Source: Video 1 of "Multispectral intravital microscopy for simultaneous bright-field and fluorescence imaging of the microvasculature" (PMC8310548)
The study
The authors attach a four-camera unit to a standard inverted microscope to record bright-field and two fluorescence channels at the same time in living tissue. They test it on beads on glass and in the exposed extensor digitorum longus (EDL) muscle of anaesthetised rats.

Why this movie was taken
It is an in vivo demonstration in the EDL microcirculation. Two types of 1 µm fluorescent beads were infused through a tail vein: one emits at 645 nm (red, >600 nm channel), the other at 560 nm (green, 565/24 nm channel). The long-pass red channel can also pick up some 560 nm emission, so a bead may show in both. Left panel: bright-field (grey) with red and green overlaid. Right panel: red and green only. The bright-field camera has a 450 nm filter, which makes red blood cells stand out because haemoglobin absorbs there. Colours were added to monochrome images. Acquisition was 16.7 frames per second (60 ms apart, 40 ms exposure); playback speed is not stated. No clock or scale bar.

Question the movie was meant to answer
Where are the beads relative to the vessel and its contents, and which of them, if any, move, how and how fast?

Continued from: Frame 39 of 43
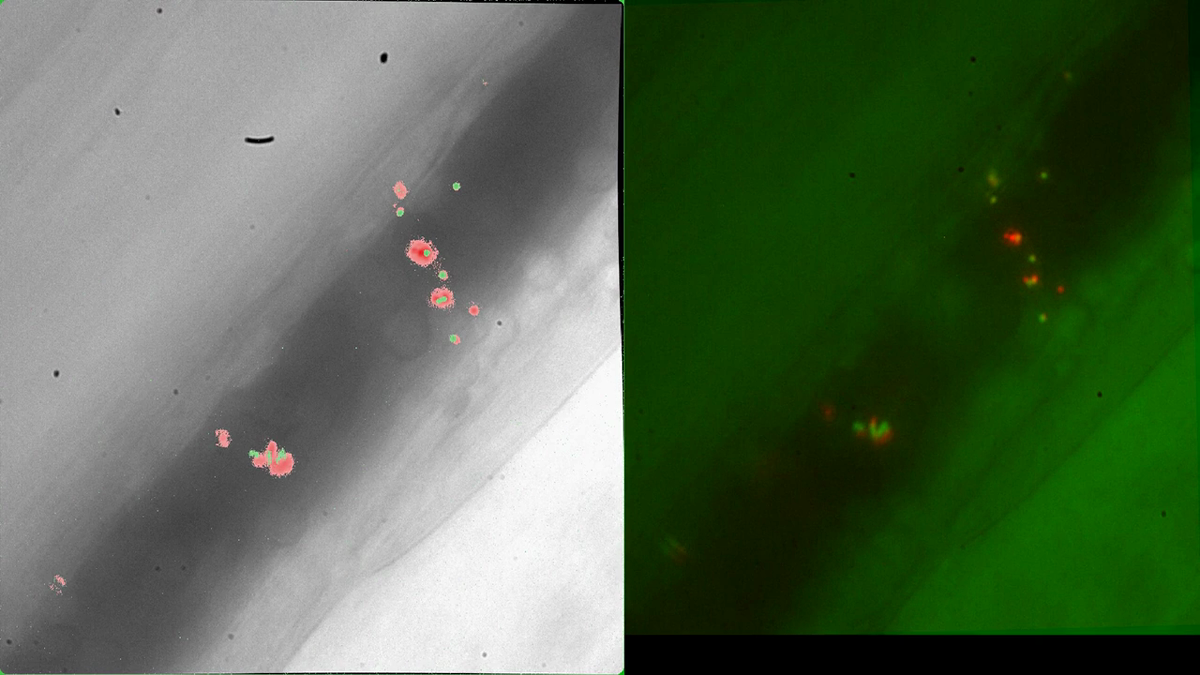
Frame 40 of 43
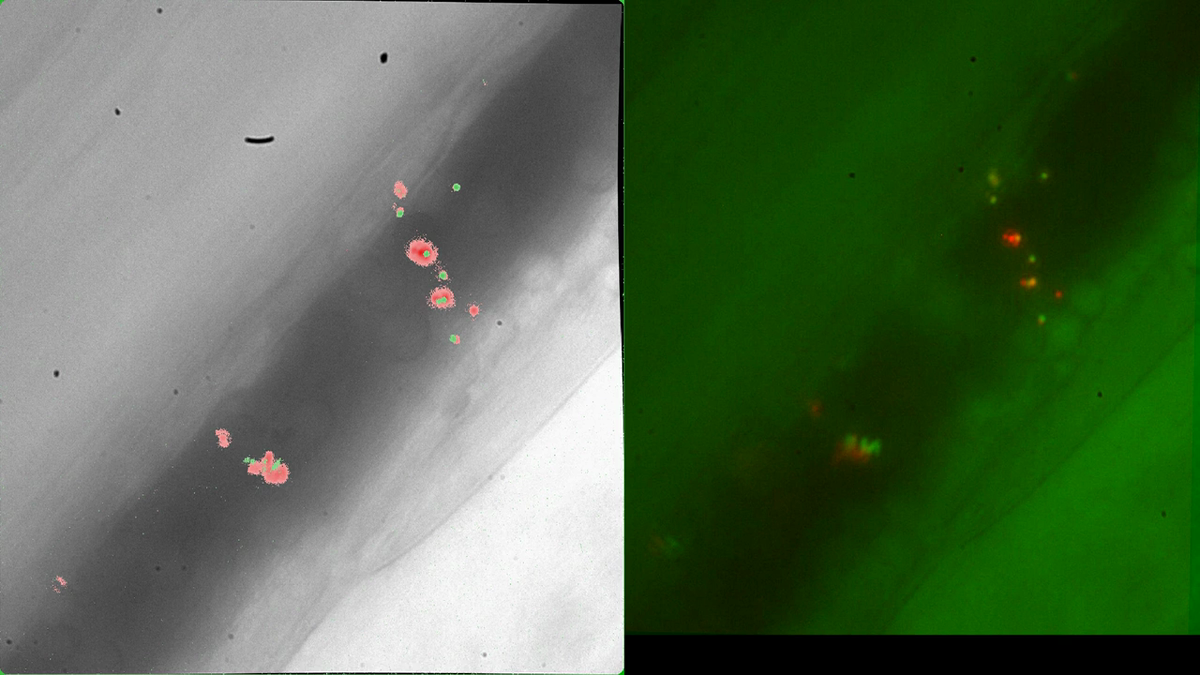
The bead group is being dragged faster down the vessel: it covers about a quarter of its width in this step, against roughly 15–20% in each of the last three. The held beads upstream and beside it do not move in the overlay, so drag on the group has risen or its grip has loosened. Its outline in the overlay is not smeared into a streak, so this is still far from the earlier surges.

The path now runs almost parallel to the vessel axis as the group draws nearly level with the held bead. The oblique drift was therefore temporary, which suits a local flow skew or an obstacle the group has skirted.

The 560 nm signals and >600 nm lobes keep nearly the same arrangement without clear turning. A coherent aggregate or bead-carrying cell fits better with sliding or drifting than rolling. The larger displacement and blur in the fluorescence panel partly reflect that panel running ahead of the overlay in this frame, so the overlay gives the better step.

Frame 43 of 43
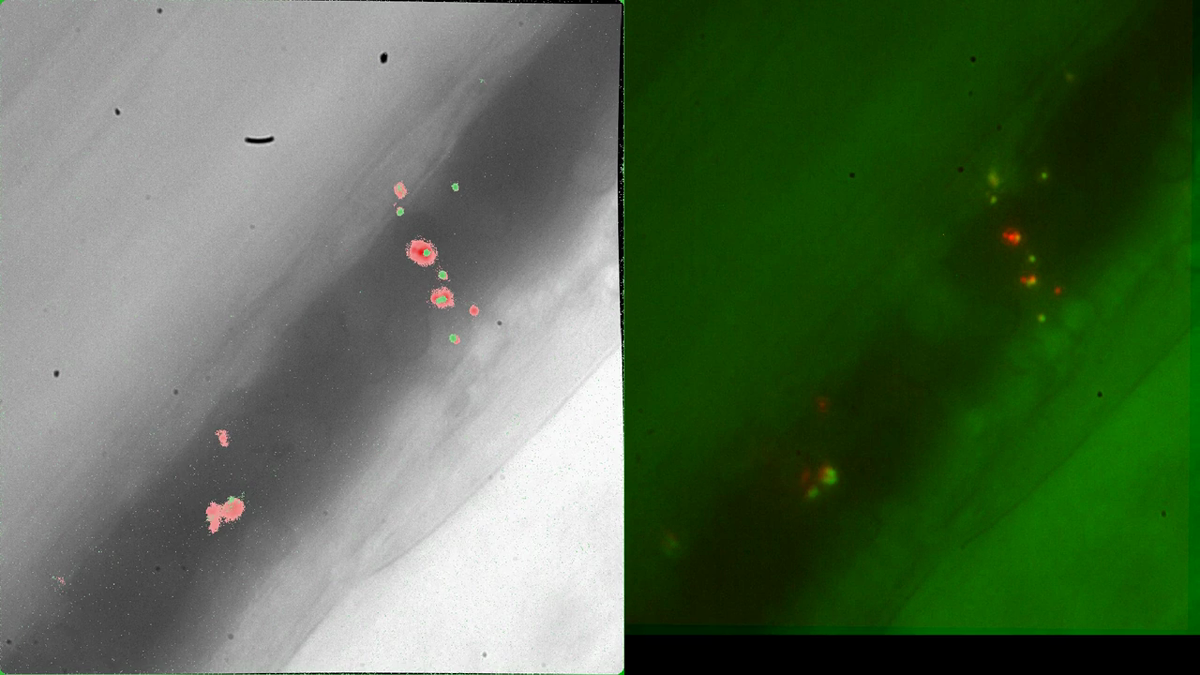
The acceleration seen at frame 40 becomes another brief surge, which carries the bead group past the held bead beside it. It first moves about a third of its width and then draws out into a streak along the vessel. By the last frame it is compact again, over a full width farther on, while the held beads have not moved.

The small and large >600 nm lobes and the paired 560 nm signals reappear together, so the group survived the surge. They are turned by roughly 55° against the earlier slow turning, back to much the arrangement seen after the surge at frame 20. Wall-to-wall rolling would not bring them back this way; a cohesive body that swings as it is released fits better.

Just behind the group, the bright-field, about four frames late, shows dark specks in the beads' own pattern where they lay earlier, but only a doubtful pale outline around them. A bead-carrying leukocyte remains the likeliest carrier rather than a proven one.

At 60 ms per frame, this surge starts about 1.4 s after the previous one, longer than the earlier 0.9 s interval. Several pale cells along one wall also slide faster in the fluorescence panel around now, while others do not, so a patchy rise in flow may have helped. Contact that repeatedly catches and releases also fits.

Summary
An EDL microvessel, probably a venule, carries infused beads past pale, haemoglobin-free round cells that creep along its walls. These are almost certainly leukocytes, though none is labelled. Haemoglobin absorption marks the blood column but does not resolve single red cells. Times assume 60 ms per frame.

At 0 s, faint streaks show beads moving fast along the lumen past a held set. Within a frame or two the arrivals had dropped to a creep, which carried them through the held set until about 0.7 s. After a pause, they broke loose at 0.9 s (frame 16), surged in two steps and came to a near halt as a compact group by 1.15 s (frame 20). The group then crept down the vessel, turning by about 45° while keeping its bead spacing, until about 1.8 s. It sped up modestly from 1.9 s, slanted across the lumen, then surged past a held bead at 2.4–2.5 s, swinging back to its earlier orientation. The held beads kept their places throughout.

The pale cells moved the same way: about 1–2 of their own widths per second, with occasional jumps. Exposing muscle for microscopy can itself start such rolling, as in mouse cremaster, where it depends on P-selectin (PMC4396399).

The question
The movie answers this partly. Most visible beads are stationary, at the vessel margin or projected over its lumen, from frame 1 to 43. One group, containing several 560 nm signals and a probable 645 nm bead, moves down the vessel: creeping from frame 2, surging (frames 16–20), creeping and turning (20–40), then surging again (40–43). It is as wide as one pale cell and creeps at the same pace, about 2 widths per second, or some 20 µm/s if the cells are 10 µm across. Its fastest frame-to-frame step is about ten times quicker. The frame 1 streaks span nearly two group widths in 40 ms, some twenty times the creep.

The bright-field image runs about four frames (0.24 s) behind the fluorescence, so a moving bead in the overlay is not drawn on the cells around it at that moment. Speeds in µm/s need a scale bar. Depth, adhesion and red-cell flow are unresolved, and bleed-through and channel-timing offset limit bead identification.

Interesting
1. The moving beads stay together through surges and turn as a unit. They match the pale cells in size and pace, so they probably ride on or in a leukocyte. I am confident of cohesion and fairly confident of the carrier; a free aggregate is not excluded. Labelling leukocytes (anti-CD45) and platelets, and checking the infusate for clumps, would test this.

2. The group stops and restarts irregularly. One pale cell slid on while the beads paused, and one jumped with them while most did not. This favours repeated catching and release at the endothelium, perhaps with patchy changes in flow, over a pulse of the whole stream. Jerky rolling with jumps as tethers break is known for neutrophils (PMC8230032). The movement is clear, the cause is not. Blocking P-selectin would test adhesion; recording ECG and respiration alongside labelled red cells would test for flow changes.

3. The held beads form an oblique row across the vessel, beside which the arrivals slowed, yet pale cells creep past it. The row could mark a crossing capillary, a branch opening or sticky endothelium. The row is clear, but its meaning is a guess, because projection hides depth. Confocal stacks with labelled endothelium would show where the beads sit, and comparing bead coatings would test stickiness.

